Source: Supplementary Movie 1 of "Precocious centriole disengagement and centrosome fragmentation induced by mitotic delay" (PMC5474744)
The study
The authors hold human RPE1 cells (hTERT-immortalised retinal-pigmented epithelial cells) in prometaphase for defined periods, then release them, and test what the length of the delay does to centrosomes and centrioles. Cells are first synchronised in G2 with the CDK1 inhibitor RO3306, then released into monastrol, an Eg5 inhibitor that arrests them in prometaphase. Washing monastrol out lets a bipolar spindle assemble.

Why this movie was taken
It follows centrioles live after washout. From its number and the file order it is the cell given the brief (1 h) arrest, for comparison with cells arrested for 8 h; the caption itself does not print the arrest time. The cell expresses eGFP-centrin-2, which marks centrioles (bright spots, shown in grey). There is one panel. Frames are maximum projections of confocal z-stacks taken every minute; the printed clock (min:s) runs from 03:00 to 38:00, with imaging starting about 3 min after washout. No scale bar is shown.

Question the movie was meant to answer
How do the centrioles move, and how are they positioned relative to one another, after monastrol is removed?

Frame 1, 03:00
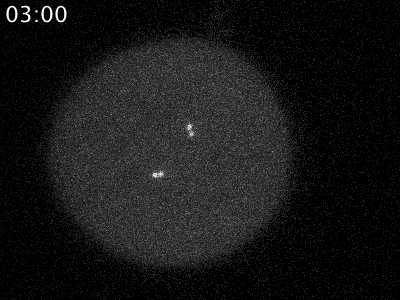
This RPE1 cell is in mitosis with two centrosomes, each built around one centriole pair: a mother and the daughter assembled beside it in the preceding interphase. The surrounding pericentriolar material nucleates spindle microtubules. Eg5, a tetrameric kinesin-5, normally slides antiparallel microtubules apart and so pushes the centrosomes to opposite poles; with monastrol blocking it, the spindle stays monopolar and the checkpoint holds the cell in prometaphase. Washout lets Eg5 work again. Mother and daughter usually stay engaged until late mitosis, when Plk1 and separase activity help release them, which licenses a new round of duplication (PMC4682042). The experiment therefore tests two distances: between centrosomes, which reports spindle assembly, and within each pair, which reports whether the arrest has loosened the mother–daughter link.

Three minutes after washout, the cell is rounded, as expected in mitosis, and unbound eGFP-centrin-2 fills its cytoplasm. Four centrioles are resolved as two tight pairs, the normal mitotic number. Within each pair the two spots lie only about three hundredths of the cell's diameter apart, which is consistent with engagement, though a projection hides separation in depth. The pairs lie near the cell centre, about a quarter of the cell's diameter apart. One frame cannot show whether this is still the arrested arrangement or whether Eg5 has already begun to part the centrosomes since washout. Chromosomes and microtubules are unlabelled.

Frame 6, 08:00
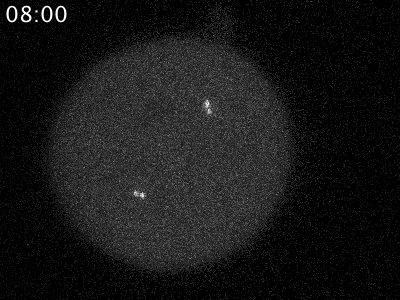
The cell is converting its collapsed spindle into a bipolar one. The two centrosomes move apart in opposite directions along a nearly constant axis, and their projected separation doubles in five minutes, to almost half the cell's diameter. The movement is steady, at about a twentieth of the diameter each minute with no pause or reversal, and is already under way in the first minute. Separation therefore probably began before imaging did.

Eg5, free of monastrol, is probably sliding antiparallel microtubules between the asters and driving both poles outward. Dynein pulling on astral microtubules from the cortex could contribute, and a tilting spindle could exaggerate the projected gain.

Within each pair, the centriole spacing barely changes. One pair keeps its orientation, while the other turns by about twenty-five degrees although the pole-to-pole axis hardly moves, so this centrosome is already pivoting as it travels. Each mother and daughter move as a unit, with no sign that spindle forces are pulling them apart. This is consistent with engagement persisting, although pericentriolar material could also hold disengaged centrioles together.

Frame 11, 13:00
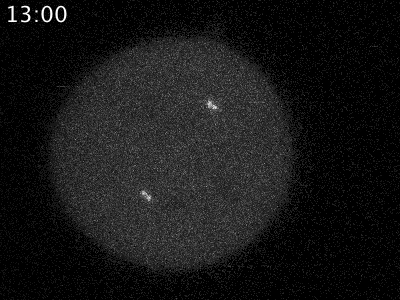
The centrosomes stop separating, as expected of a spindle reaching bipolar length where outward and inward forces balance. They move apart until about 10:00, hold at just over half the cell's diameter until 11:00, then approach again, so that by 13:00 their projected separation is back to its 08:00 value. Eg5's outward sliding is probably now opposed by bioriented chromosomes pulling through kinetochore fibres, and by minus-end motors such as dynein and HSET. A spindle tilting in depth would look similar.

Each pair turns, in opposite senses, until both lie roughly across the pole-to-pole axis. For one pair this continues the turn it had begun earlier; for the other it is new. That axis barely changes, so the whole cell has not simply rotated in plane; each centrosome probably pivots as its microtubules reorganise, though tilt could contribute. The centrioles remain close throughout, so mother and daughter turn together, still consistent with engagement. The round cell shows no sign of anaphase.

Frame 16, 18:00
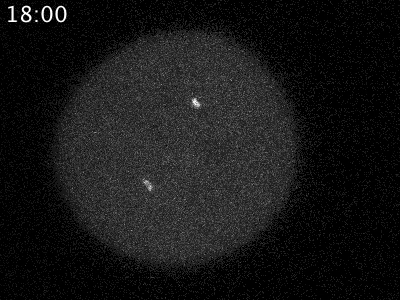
The spindle settles to a shorter, steadier length, consistent with a cell aligning its chromosomes and approaching metaphase. The centrosomes draw together mainly in the first minute, then their projected separation changes little, ending near two-fifths of the cell's diameter. Outward Eg5 sliding and inward pulling through kinetochore fibres are probably close to balance, although tilt in depth could also shorten the projection.

From about 15:00 the pole-to-pole axis swings by roughly ten degrees. Cortical dynein pulling on astral microtubules commonly turns spindles this way, but whole-cell rotation is possible. Both centriole pairs turn modestly the opposite way, so they no longer lie squarely across the axis; each centrosome therefore retains some freedom to pivot at its pole.

Mother and daughter stay together. One pair's spots nearly merge, probably because the pair tips in depth, while the other keeps its spacing. Neither shows disengagement, and the cell remains round with no anaphase pole separation.

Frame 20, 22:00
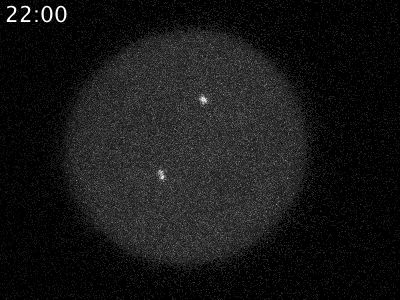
The cell is holding its bipolar spindle in what is probably late prometaphase or metaphase, with forces on the poles near balance. The centrosomes' projected separation stays almost constant until about 20:00, then dips by roughly a tenth, mostly in the last minute, as one centrosome moves inward while the other largely keeps its place in the cell. This could be a small imbalance between Eg5's outward sliding and inward pull through kinetochore fibres, but a spindle tipping in depth would look the same. The earlier swing has largely stopped, so cortical pulling may now be more balanced.

Mother and daughter remain together at both poles. The pair whose spots had nearly merged briefly lengthens at 19:00, then becomes compact again without losing total signal, supporting tipping in depth over any lasting change in spacing. The other pair remains resolvable and looks no wider, but turns by nearly twenty degrees, against the small remaining drift of the axis, so its centrosome still pivots at the pole. Engagement is therefore still plausible, and the round cell shows no sign of the pole separation or elongation expected in anaphase.

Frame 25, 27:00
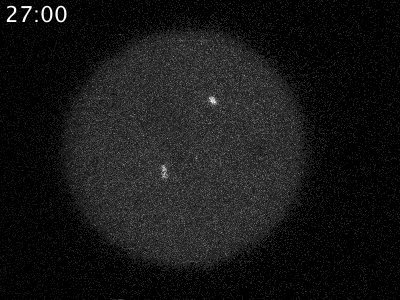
The cell is holding its spindle at a steady length, as expected of metaphase or a late stage of chromosome alignment, when Eg5's outward push and the inward pull through kinetochore fibres are matched. The centrosomes stay just over a third of the cell's diameter apart with only minute-to-minute variation, so the shortening at 22:00 was not the start of a collapse. The spindle itself still moves: its pole-to-pole axis swings back by almost ten degrees by 26:00, undoing the earlier turn, before partly recovering. By the end the whole spindle has also slipped a little along its axis, toward the pole with the compact pair. Cortical dynein on astral microtubules is probably still adjusting spindle orientation and position, and the reversal suggests that the stronger pull changes side.

Each mother and daughter remain close. The more resolvable pair pivots by about fifteen degrees and looks a little longer at the end, but the change is about as large as its fluctuation and could reflect tilt. The compact pair alternates between elongated and rounder forms without lasting widening. Disengagement is therefore not evident, and the poles show no anaphase separation; whether the checkpoint has been satisfied cannot be told without chromosome labelling.

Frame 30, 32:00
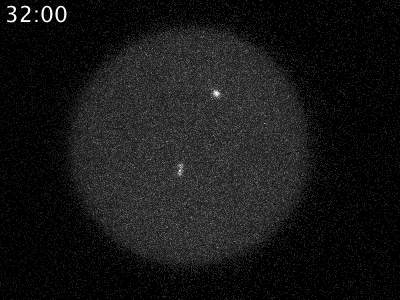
The cell keeps its spindle length but moves and reorients the spindle, consistent with metaphase or finishing alignment. The centrosomes' separation lengthens slightly at 28:00, dips at 30:00 and returns almost to its starting value, so inward and outward forces still balance on average. The whole spindle slides along its own axis, mostly by 29:00: the pole with the compact pair comes closer to the cortex while the other nears the cell centre, until the first lies more than twice as far from the centre. The pole-to-pole axis then turns by about eight degrees between 29:00 and 31:00, and has not swung back by 32:00. Uneven pulling by cortical dynein on astral microtubules is a likely cause of both. The more resolvable pair turns slightly the other way, which argues against rigid rotation of the whole cell as the only explanation.

That pair ends no longer than at 27:00, so its slight lengthening then was probably fluctuation or tilt. The other pair stays compact and looks almost round by 32:00, probably seen more nearly end-on. Mother and daughter still travel together at both poles, with no evident disengagement. The cell remains round, and no anaphase pole separation has begun.

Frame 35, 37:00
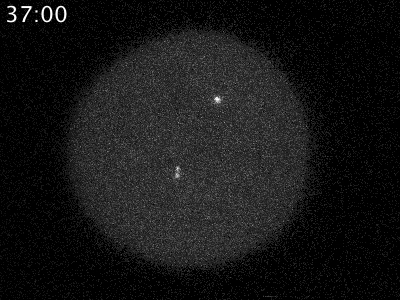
The cell is still holding a bipolar spindle at nearly constant length, probably in metaphase or completing alignment, and little else changes. The centrosomes' separation shortens by about a twentieth after 32:00, then recovers by 37:00. The pole-to-pole axis shifts by only a few degrees, much less than in the previous interval. Eg5's outward sliding and the inward pull through kinetochore fibres therefore still appear balanced, and cortical pulling is probably more even.

The resolvable pair keeps two distinct spots at the same close spacing and tilts only slightly back and forth. The other pair lengthens briefly at 33:00, then looks nearly round again, so its projection says little about its true spacing. More than half an hour of spindle assembly and reorientation has produced no visible mother–daughter separation, consistent with engagement surviving a short arrest, though proximity alone cannot prove it. The cell stays round, with no anaphase pole separation.

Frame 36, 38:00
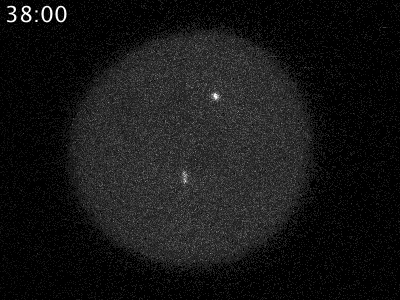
The spindle turns abruptly while keeping its length, so the cell ends the movie still in mitosis, probably in metaphase or late alignment. The pole-to-pole axis swings by about eight degrees in one minute, mainly because the centrosome with the resolvable pair shifts sideways. Cortical dynein pulling unevenly on its astral microtubules is a likely cause. The poles lie only about a twentieth farther apart, within earlier fluctuations, so this is not evidence of anaphase.

The resolvable pair becomes less distinct but no longer; its spots have lower peaks without losing total centrin signal, as expected if the moving centrosome blurred during the z-stack or tilted slightly. It may turn slightly in the same sense as the spindle. The other pair stays compact.

Across the movie, the centrosomes separate and settle into opposing poles while each mother and daughter remain together. This is consistent with engagement surviving a short arrest, but without linker markers, anaphase or the 8 h comparison, this movie alone cannot establish it.

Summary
Monastrol blocks the kinesin Eg5, so the centrosomes cannot form opposite poles; washout lets Eg5 slide antiparallel microtubules and build a bipolar spindle. Each centrosome contains a mother and daughter centriole, seen here as paired eGFP-centrin-2 spots. The two centrosomes begin a quarter of the cell's diameter apart (03:00), move apart immediately, and peak at just over half a diameter (10:00–11:00). They then draw back to about two-fifths by 18:00 and stay just over a third from 22:00 to 38:00. Outward sliding is probably balanced by inward kinetochore-fibre pulling and minus-end motors, although tilt in depth could contribute to the shortening.

The pole-to-pole axis is nearly fixed until about 15:00, turns by some ten degrees, swings back by 26:00, then turns forward again, ending roughly fifteen degrees from its start; half of that comes in the last minute. Cortical dynein pulling on astral microtubules is the probable cause. Each pair travels and pivots as a unit. The cell is still round at 38:00, with no anaphase pole separation, probably in metaphase or late alignment.

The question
The centrioles move as two pairs: the centrosomes separate (03:00–10:00), draw back (11:00–22:00), then hold their distance while the spindle reorients (22:00–38:00). Within each pair, mother and daughter remain within about three hundredths of the cell's diameter of each other throughout. Two spots are resolvable in both pairs at 03:00 and 13:00, and in one pair at 32:00; the other then appears compact, so its spacing is uncertain.

The movie answers the question clearly for centrosome movement and only partly for mother–daughter position. It shows no visible disengagement. Separated centrioles would have been seen: in the companion 8 h cell (Supplementary Movie 3) four centrioles lie scattered at 03:00, at least a third of the cell's diameter apart, and in Supplementary Movie 2 the bright and faint spots of each pole start about a tenth apart. Prolonged arrest with another Eg5 inhibitor also separates centrioles in RPE1 cells (PMC4583256). But projections hide depth, and closeness does not prove engagement, since one such separated pair in Movie 2 comes back together. One cell per movie, with no arrest time printed here, cannot establish what delay length does.

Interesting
The resolvable pair turns through roughly a hundred degrees between 03:00 and 34:00, almost all in one sense, while the spindle axis turns far less and overall the other way. It lies across the axis at 13:00 but within about thirty degrees of it by 32:00 and 38:00. The centrosome may pivot at its pole while remaining coupled to the spindle. I am fairly sure of the projected turn, less of its cause; 3D tracking with labelled microtubules and a mother-specific marker would test it.

The spindle becomes off-centre, mostly between 20:00 and 29:00: by 32:00 the compact-pair pole lies more than twice as far from the cell centre as the other. Unequal cortical pulling could do this. Centrosome age is a less likely explanation, because old and young poles lie at similar distances from the cortex in metaphase RPE1 cells (PMC11252449). The offset is clear in projection, the cause speculative. Astral ablation or dynein inhibition, with cenexin labelling, would test it across many cells.

The spindle appears to overshoot before shortening. Eg5 may act before chromosomes biorient and generate inward force. I am moderately sure, because tilt could mimic it; 3D pole distances with kinetochore labelling, and with HSET or Nuf2 depletion, would distinguish these.

